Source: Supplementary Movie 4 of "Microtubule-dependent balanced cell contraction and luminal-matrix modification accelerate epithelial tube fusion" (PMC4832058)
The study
The authors film living Drosophila embryos in which branches of the tracheal system meet and join. Each branch is led by a tip cell, called a fusion cell, with stalk cells behind it; two fusion cells from opposite branches meet and form a new junction. The study examines cell adhesion, the cytoskeleton and secretion in these cells.

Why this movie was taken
It is high-speed imaging of E-cadherin during roughly the first 3 min after two fusion cells touch. The marker is E-cadherin-GFP, a fluorescent version of the adherens-junction protein; brighter grey means more of it. No perturbation is mentioned; the exact driver line is not stated for this movie. There is a single greyscale panel, with a frame counter top left and a clock top right (0 to about 3 min 18 s, about 0.2 s per frame; many frames are repeats, so true sampling may be slower). No scale bar is visible, and cells and junctions are not labelled.

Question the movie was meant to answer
Where is E-cadherin-GFP in the fusion cells, and does its distribution change over the minutes after contact?

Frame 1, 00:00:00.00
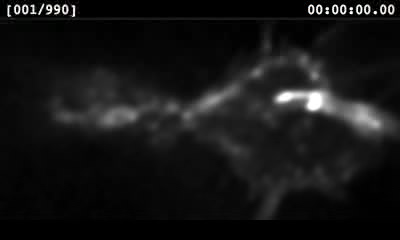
Two tracheal fusion cells, each leading an opposing branch of the embryo's airway, have just met and must turn a first touch into a lasting junction. E-cadherin is the homophilic adhesion protein for this: molecules on facing membranes bind each other and, through catenins, link to actin. Each fusion cell already has an E-cadherin junction with the stalk cell behind it. In tracheal fusion generally, a second junction forms at the new contact, becomes a ring, and the lumen is later joined through both cells. The movie asks whether E-cadherin-GFP is redistributed in the first minutes, by surface flow, delivery in vesicles, or capture at the contact.

At this moment E-cadherin is very unequally distributed. In the larger, better outlined cell it is most concentrated in a bar and knob deep in the body, continuing into the branch behind, probably the old fusion–stalk junction. Weaker, patchy signal traces this cell's surface and its thin protrusions, which suggest it is still exploratory. The partner is dimmer, with one elongated patch that may be its own rear junction, though it may also lie partly out of focus. Where the two cells taper together there are only faint puncta and a moderately enriched strip along one edge, so no mature new junction is evident yet.

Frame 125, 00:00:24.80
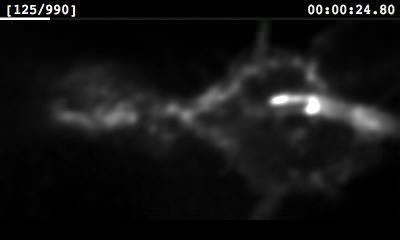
Over these 25 seconds the fusion cell's surface E-cadherin rearranges, while its large internal store hardly moves. The bar and knob keep their shape, with the bar's front reaching only slightly closer to the contact. That fixed position fits an anchored junction, but the bar and knob are too bright for the display to reveal a modest loss, so whether this store supplies the new contact cannot be judged here.

Along the cell edge leading to the partner, the smooth strip stays even for about 12 seconds, then bulges and breaks into irregular clumps. The separate puncta farther back along that edge also blur into a more continuous line. Small cadherin clusters are probably being shifted by cortical actin or membrane ruffling, although a slight tilt of the membrane could look similar.

A faint patch becomes visible in the cytoplasm below the knob in the second half; it could be vesicles carrying E-cadherin, but no path to the surface can be followed. Where the cells meet, the small puncta persist without clear growth; they dim and recover together with the partner's signal, as a small focus change would do, so adhesion there still looks sparse.

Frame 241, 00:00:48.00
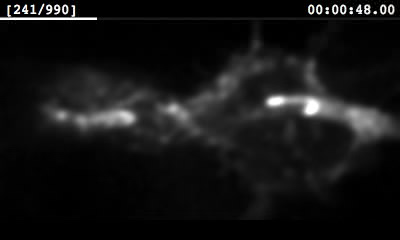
The first sign of E-cadherin building up where the two fusion cells meet appears in this interval. One contact punctum stands out from about 40 seconds, and by 48 seconds it is part of a short oblique streak between the cells. This is probably cadherin clustering as facing molecules bind, but it is still small and patchy, not a ring. The partner's elongated patch sharpens and brightens by about as much (roughly half) over the same seconds, so the partner side coming into focus may account for part of the gain at the contact.

The nearby cortical cadherin does not simply flow into it. From about 36 seconds a clump on the larger cell's leading edge drifts away from the contact, leaving the edge dimmer there, even as the bar's front edges slightly toward the partner. Rearward cortical actin flow could do this.

A faint strand also becomes clearer between the bar's front and the contact, perhaps a vesicle track or a membrane fold, though no cargo can be followed. The bar and knob otherwise keep their shape.

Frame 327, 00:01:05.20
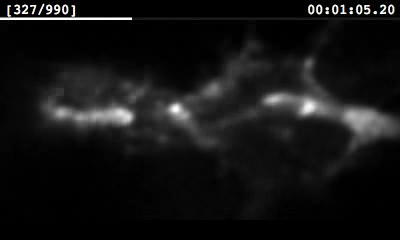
E-cadherin is now concentrating at the new contact. The punctum between the fusion cells holds its place and brightens from about 57 seconds into the most intense spot there, while the streak below it becomes a more continuous line. The partner's bar stays level over the last 13 seconds, so this rise is not just focus. Stable position with rising signal fits cadherins being trapped as they bind across the two membranes and couple to actin, though it is still a spot and line, not a visible ring.

The larger cell is also beginning to shorten: its bar front and knob both move toward the contact, closing the contact-to-knob distance by about 4% in this interval. Early contraction along the branch axis would do this, carrying the rear junction forward, though a tilt of the cell could contribute.

Inside that cell, the faint strand sharpens into a nearly unbroken link from the bar's front to the lower end of the contact line. In tracheal fusion cells generally, an actin and microtubule track spans this route (PMC5028017), so it may be a delivery path, but no moving cargo is resolved. The bar's front and the knob dim meanwhile; release of cadherin or a focus shift could explain this.

On the leading edge, the clump smears out and another appears nearer the contact by 57 seconds, which weakens my suggestion of steady rearward flow.

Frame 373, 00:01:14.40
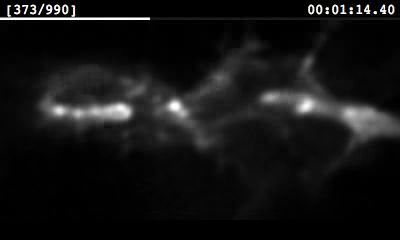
The new contact keeps gaining E-cadherin while the partner fusion cell comes into clearer view. The bright punctum enlarges clearly, its bright core growing by nearly half, and the line below it persists. This growth outpaces the small rise in the partner's bar, so cadherin is probably still being captured by binding across the membranes.

The partner's bar straightens and brightens gradually, and its rear part resolves into separate beads by 1:14. At the same time, the haze above the bar clears into a thin rim around a dark interior, probably cell cortex around cytoplasm or nucleus. Because bar and rim sharpen together, this cell has probably moved into the focal plane, so the brightening is weak evidence for new cadherin there. The bar's stable length supports an anchored rear junction, matching the one in the larger cell.

In the larger cell, the leading-edge clump shifts away from the contact and fades, so cortical cadherin still moves both ways. The internal strand blurs and bows along the edge of a dark rounded area, probably the nucleus, after about 1:11, and the cytoplasmic patch fades; neither yet shows delivery.

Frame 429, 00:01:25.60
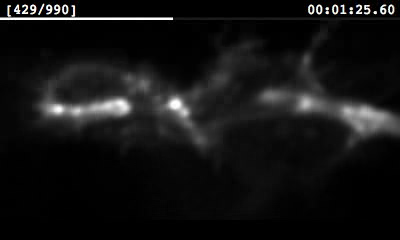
The new contact is consolidating: its E-cadherin is becoming more sharply organised along the interface between the fusion cells. The main punctum becomes rounder and slightly brighter without moving, a small second bead separates beside it by about 1:20, and the trailing line straightens into a narrow band. Probably, trapped cadherin is gathering into clusters while actin tension or closer membrane apposition straightens the interface. A band with beads could be a junction seen edge-on, but a ring is still not shown.

The larger cell's bar front and knob fade and blur gradually, along with its leading edge and internal strand, while the partner's rim sharpens. Opposite changes in the two cells suggest the focal plane is tilting toward the partner, so this dimming is poor evidence that old cadherin is supplying the new contact.

In the partner, a forked patch ahead of its stable bar breaks into small puncta by 1:25. These could be vesicles or ruffling membrane; none is seen reaching the contact.

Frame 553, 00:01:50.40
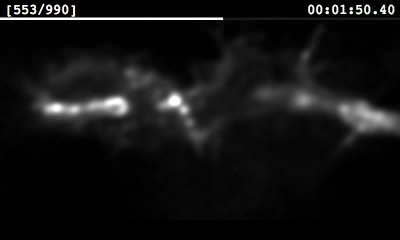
The new contact matures from a band into a row of E-cadherin clusters. The line below the main punctum resolves into separate beads from about 1:33, and they persist to 1:50 while the signal between them falls. Probably, bound cadherin is gathering into actin-anchored clusters as weakly held molecules leave the gaps, though sharper focus could also reveal beads already there.

The main punctum also gains a short spur into the partner, faint at about 1:30 and distinct by 1:38, pointing toward the partner's bar. It could be membrane folding inward, cadherin-bearing vesicles, or a junction edge tilting into view. The space between spur and bar stays dark, so no transfer is shown.

The partner's bar ends in a hook around a dimmer centre, clear from about 1:42. This refines my earlier reading: the bar may be the stalk's line junction, and the hook the fusion–stalk ring around the lumen tip. The larger cell's bar front and strand keep fading, still consistent with focus drift.

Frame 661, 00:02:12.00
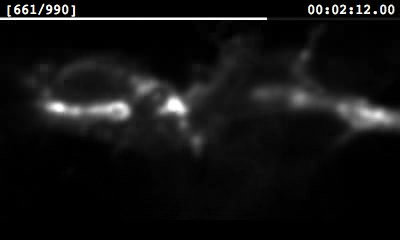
The new junction is now concentrating its E-cadherin into one compact patch. From about 1:57 the main punctum broadens, and by 2:08 the nearest bead and the spur have merged with it into a bright wedge. The middle beads of the row fade, while a separate bead sharpens at the far end from about 2:04. Probably, actomyosin pulls neighbouring clusters together, with added capture or delivery possible. This qualifies my last note: not all the beads are stable anchored units. No opening is visible in the patch, so it is not yet a ring.

In the partner, the hook closes gradually into a small loop with a dim centre by 2:12, which strengthens the reading of a fusion–stalk ring around the lumen tip. Between loop and contact, the forked patch condenses and brightens, and faint strands extend from it toward the wedge from about 2:08. These could be membrane or vesicle-rich cytoplasm, but no cargo is seen arriving, and the cell's sharpening rim suggests focus contributes.

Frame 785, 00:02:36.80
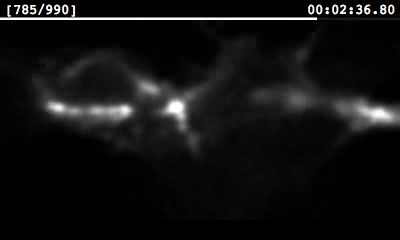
The new junction holds its main E-cadherin cluster in place while reorganising around it. The wedge becomes a rounder, compact spot by 2:24. The signal just below it then strengthens and joins it as a short tail by 2:36, while the separate far bead smears and dims from about 2:24. Clusters near the main spot are therefore kept or reinforced and the distant one is not, as expected if binding and actin tension favour the established site. There is still no opening in it.

In the partner, the forked patch condenses by about 2:20, then stretches into an oblique rod along the cell edge, pointing toward the contact. This makes cortical cadherin under tension more likely than a vesicle cluster, but the rod does not merge with the junction. Faint puncta also appear below the bar, possibly vesicles, without traceable movement.

The loop's dim centre closes by about 2:28, leaving a solid end. The ring may have tilted edge-on or left focus, so my fusion–stalk ring reading remains provisional.

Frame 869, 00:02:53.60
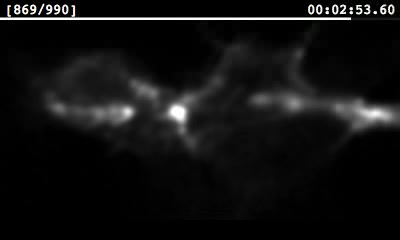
The new junction keeps gathering its E-cadherin into one spot. The spot becomes rounder and slightly broader by 2:53 while its short spur into the partner fades and the tail below thins to a small bead and a faint line. Probably, actin tension is drawing neighbouring clusters in while binding holds them, though direct delivery could also contribute. There is still no visible opening.

The larger fusion cell is drawing its rear junction toward this spot: the knob ends the interval about 4% nearer the contact, and about 18% nearer than at 0:00. Contraction along the branch axis is the likely cause, with cell tilt as an alternative; the partner's bar keeps its distance.

Focus now seems to drift back toward the larger cell. Its leading edge becomes more continuous up to the contact, and its bar front sharpens into two clumps, mostly after 2:48. The partner's rim blurs and its bar dims, especially at the rear. The larger cell's bar and knob recover only a small part of their early brightness, so focus contributed to the earlier dimming, but bleaching or release of cadherin is not excluded. The contact spot stays bright through both drifts, so its enrichment is more convincing.

The partner bar's front end also stays bright, as a dense fusion–stalk junction might. The rod on its edge breaks into fainter clumps by 2:53 without joining the contact, so it is no clear supply.

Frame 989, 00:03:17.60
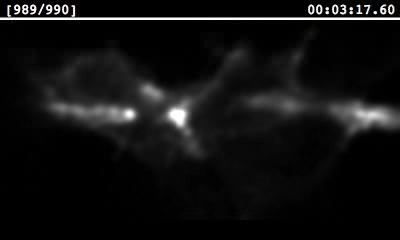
The new junction ends the movie as the strongest E-cadherin cluster between the fusion cells. The spot stays saturated-bright and broadens slightly into a wedge, while the tail below it thickens and lengthens along the interface by 3:17. The tail's return after thinning suggests that cadherin is still exchanging or being captured along the contact, or that the interface is tilting into focus. No opening appears, so a ring is not shown.

The larger cell shortens further: its knob comes another 5% nearer the contact, about a fifth nearer than at the start, and its bar front has advanced too. The partner's bar does not close in, so the shortening is one-sided so far. Contraction of the larger cell fits best, although tilt could exaggerate it. Its bar front dims again, probably through focus.

In the partner, the clumps on the cell edge draw together into one short patch, slightly nearer the contact from about 3:05. This fits cortical contraction or flow, but a dark gap remains. The bar's front end rounds into a discrete spot without advancing, as expected of an anchored junction.

Over three minutes, E-cadherin went from sparse puncta to one stable focus, while the rear junctions stayed recognisable and the larger cell's moved toward it. Local clustering under tension explains this well; vesicle delivery remains possible but was not resolved.

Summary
Two tracheal fusion cells build a new adherens junction where they meet, while each seems to keep an older junction with the stalk cell behind it. E-cadherin molecules on facing membranes bind each other and couple through catenins to actin, which can trap them at a contact. At 0:00 the larger cell has a strong internal bar and knob, probably its rear junction, and the contact has only faint puncta. One punctum stands out from about 0:40 and is the brightest contact spot by 1:05. By 1:25 the contact is a larger spot with a narrow band, which resolves into beads by 1:50. Neighbouring beads and a short spur then merge into a wedge by 2:12. The spot then changes little in size until about 2:50, broadens slightly by 3:17, and the tail along the interface thins and returns. Meanwhile the larger cell's rear knob moves about a fifth nearer the contact, while the partner's bar does not close in; axial contraction is likely, though tilt could contribute. Local capture and actomyosin-driven clustering probably explain the focus; no ring or vesicle delivery was resolved.

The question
The movie answers partly. E-cadherin-GFP lies in the bars inside both fusion cells, weakly along their surfaces and protrusions, and at the new contact. Its distribution does change: the contact goes from faint puncta (0:00) to a bright spot (1:05), a spot with a band (1:25) and a dominant cluster (2:36, 3:17). Until about 0:50 the partner brightens in step, so focus may explain part of the rise. After that the spot grows much faster than the partner's signal, and it stays bright when the partner dims near 2:50, so the enrichment is convincing. The source is unresolved: surface capture, cortical flow and vesicle delivery all remain possible. The larger cell's bar recovers little when focus seems to return, so its dimming may include bleaching or release, but transfer is not shown. Other recordings in this study suggest two requirements: with myosin inhibited, the junction marker p120-catenin is reported to reach the interface without concentrating into a spot, and with microtubules severed its contact signal is fainter than in the control.

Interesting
The contact cluster forms at one end of the visible interface, roughly in line with both rear bars (1:25, 2:36). A shared cytoskeletal axis might choose the site of adhesion, or this may simply be where the cells first touched. The position is clear, the cause a guess. Volumetric imaging with actin and microtubule markers, plus local disruption of the track, would test it.

The main cluster persists while the beads and tail beside it fade, merge and return. There may be a stable, actin-anchored pool beside a more mobile one; I am moderately sure, since tilt could mimic this. FRAP of spot and tail, with and without α-catenin, would test it.

The larger cell shortens while its partner does not (0:48 to 3:17). One cell may contract first after contact; in this study's control recording with both rear junctions marked, they converge on the contact within minutes. Confidence is moderate, because a single plane cannot exclude tilt. Volumetric tracking of both rear junctions with a myosin marker, and cutting one cell's cortex, would test it.

